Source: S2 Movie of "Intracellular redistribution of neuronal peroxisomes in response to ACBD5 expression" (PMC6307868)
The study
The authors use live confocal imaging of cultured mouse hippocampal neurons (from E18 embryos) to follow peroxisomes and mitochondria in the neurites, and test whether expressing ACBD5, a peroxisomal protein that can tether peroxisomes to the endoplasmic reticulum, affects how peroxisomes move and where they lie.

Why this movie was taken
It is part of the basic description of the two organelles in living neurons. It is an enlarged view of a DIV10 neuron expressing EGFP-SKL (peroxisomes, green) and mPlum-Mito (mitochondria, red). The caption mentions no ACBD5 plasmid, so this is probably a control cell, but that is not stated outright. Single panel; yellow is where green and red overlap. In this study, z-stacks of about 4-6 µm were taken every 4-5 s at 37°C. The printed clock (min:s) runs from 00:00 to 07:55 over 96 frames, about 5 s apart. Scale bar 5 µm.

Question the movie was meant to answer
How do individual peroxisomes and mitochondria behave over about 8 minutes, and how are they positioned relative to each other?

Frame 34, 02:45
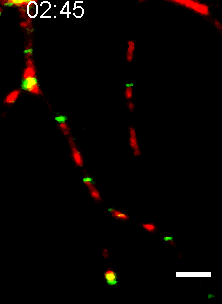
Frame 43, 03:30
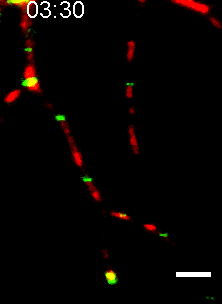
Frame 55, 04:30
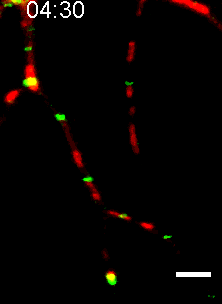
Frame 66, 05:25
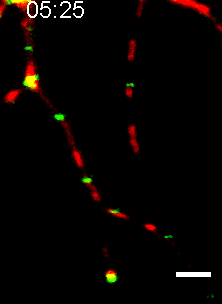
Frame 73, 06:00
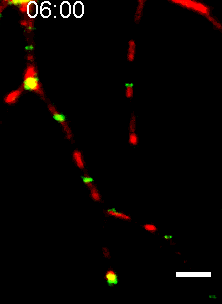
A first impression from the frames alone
A peroxisome travels a mitochondrion end to end, turns back, and stays within about the mitochondrion's length. Seen: the separate runs in the notes (02:30-02:40, 05:10-05:15, 05:40, 06:45-06:50) can be joined into one path, assuming one peroxisome. It starts at the far tip, pauses near the middle for about 2.5 min, reaches the near end at the fork by about 05:50, lingers there, then reverses. Its roughly 3 µm range, estimated from the contact sheets, is about the length of the mitochondrion. It neither enters the fork nor crosses the gap to the next mitochondrion. Inference: a mobile tether that slides on the mitochondrial surface would allow free movement along the partner but discourage leaving it. This differs from both a rigid tether and independent transport. A short shared microtubule or the fork acting as a barrier would look similar. A second weak signal near 02:35-02:45 makes identity less certain.

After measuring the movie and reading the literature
Peroxisome surfs one mitochondrion, as already published
In one nerve cell branch, a peroxisome crosses one mitochondrion end to end in jumps and stays beside it for eight minutes, as the authors already reported; its turning back coincides once with that end of the mitochondrion pulling back, but other peroxisomes did not follow when a nearby mitochondrial end moved.

What could not be tested comes first. Nothing in these movies reports contact, microtubules or tether loss, so the proposed mobile tether is untested. The one test available, whether peroxisomes beside mitochondrial tips follow them, came out against a general link: in 0 of 4 other pairs, with tips shifting 0.9-3.9 µm, did the peroxisome move more than 0.12 µm.

The path itself is real, in one peroxisome on one mitochondrion. It begins at the far tip of a 3.4 µm mitochondrion, moves to about its middle at frames 31-33, waits about 2.5 min, crosses most of the remainder in a 1.83 µm step at 63-64, reaches the fork-side end by frame 69 and later moves back. Its centre is never more than about 0.5 µm outside the mitochondrion. Neighbouring mitochondria do not jump, so drift is excluded. A second green patch makes identity slightly uncertain at 32-34.

One correction to the reading is needed. The mitochondrion is not a fixed rail. Between frames 82 and 83 its fork-side end retracts by 1.4 µm and the peroxisome moves 1.3 µm the same way in the same 5 s, so this reversal is not sliding back along the surface. But this is a single event. The steps at 63-64 and 68-69 are relative movement; at frame 33 end and peroxisome move in opposite directions; at 92-93 the end re-extends and leaves the peroxisome behind. In this pair the peroxisome followed fully in only 1 of 5 end steps made while it sat there. The high overall correlation falls to 0.23 before the shared step. Being carried is therefore possible, not shown.

Confinement alone is weak evidence: most control peroxisomes move only 1-5 µm in 8 min (Fig 2e) and 84.6% lie beside mitochondria. A local track, a shared pulling force or chance would look the same.

The finding is in print. The source says some peroxisomes surf along mitochondria without passing their outline, cites this movie, points in its legend to a peroxisome in the lower part, and shows another example in Fig 5a. Figs 1, 2 and 5 and S1 Fig were opened. The authors already propose a functional interaction. What remains as new is that the partner called static shortens and re-extends, once together with the peroxisome. That is a footnote. Scoring many pairs at 1 s with a contact reporter would settle it.

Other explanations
1. Shared local track or pulling force on both organelles, no contact (about 35%). For: 0.37 µm/s is near the mean maximum speed of long-range peroxisomes (about 0.33 µm/s, Fig 2n); the mitochondrion stretches towards its distal neighbour at 83-84 and 92. Against: nothing specific; not testable here.
2. Independent short-range motion in a thin neurite that matches the mitochondrion by chance (about 25%). For: Fig 2e; 84.6% of control peroxisomes lie beside mitochondria; other peroxisomes ignore tip movement. Against: the matched step at 82-83 (one event, noticed after looking).
3. Fork as a barrier: possible for the fork-side stop, does not explain 82-83.
4. Two peroxisomes swapping at 32-34: not excluded; unlikely at 63-64 and 82-83, where one bright patch is seen before and after.
5. Drift or stage jump: rejected, neighbours stay put.

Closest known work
Nearest, opened: PMC6307868 (source): same peroxisome, same confinement, same suggestion of interaction, another example in Fig 5a. Left as new: only the measurement that the partner mitochondrion is not static and that one reversal coincides with its end retracting (1 event). The source cites fission yeast for similar movement (ref 39, not found or opened).
Opened in passages: PMC7344225 (contact review; peroxisome motility restricted by ER contacts, hitchhiking on fungal endosomes); PMC4740372 (plant peroxules and mitochondria moving in tandem with ER); PMC5888202 (MIRO1 on both organelles, peroxisome motility); PMC9076876 (mitofusins promote peroxisome-mitochondrion clustering; abstract plus a passage search that returned only its reference list).
Abstract only: PMC11078399 (yeast mitofusin contacts).

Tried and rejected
Drift or splicing: none. Threshold dependence: end shifts persist. Circular-shift test: p about 0.01, but the three events were chosen after looking and one had almost no peroxisome step; not used as evidence. Correlation 0.94 over frames 69-91: withdrawn as support because it is 0.23 within 69-82. General tip-following: 0 of 4; the tip there is a fixed-threshold edge, so dim tips, including the 3.9 µm one, may be partly threshold effects. Red mass as a compaction test: not relied on, display scaling unknown. End-stopping in S1: too little movement to score.

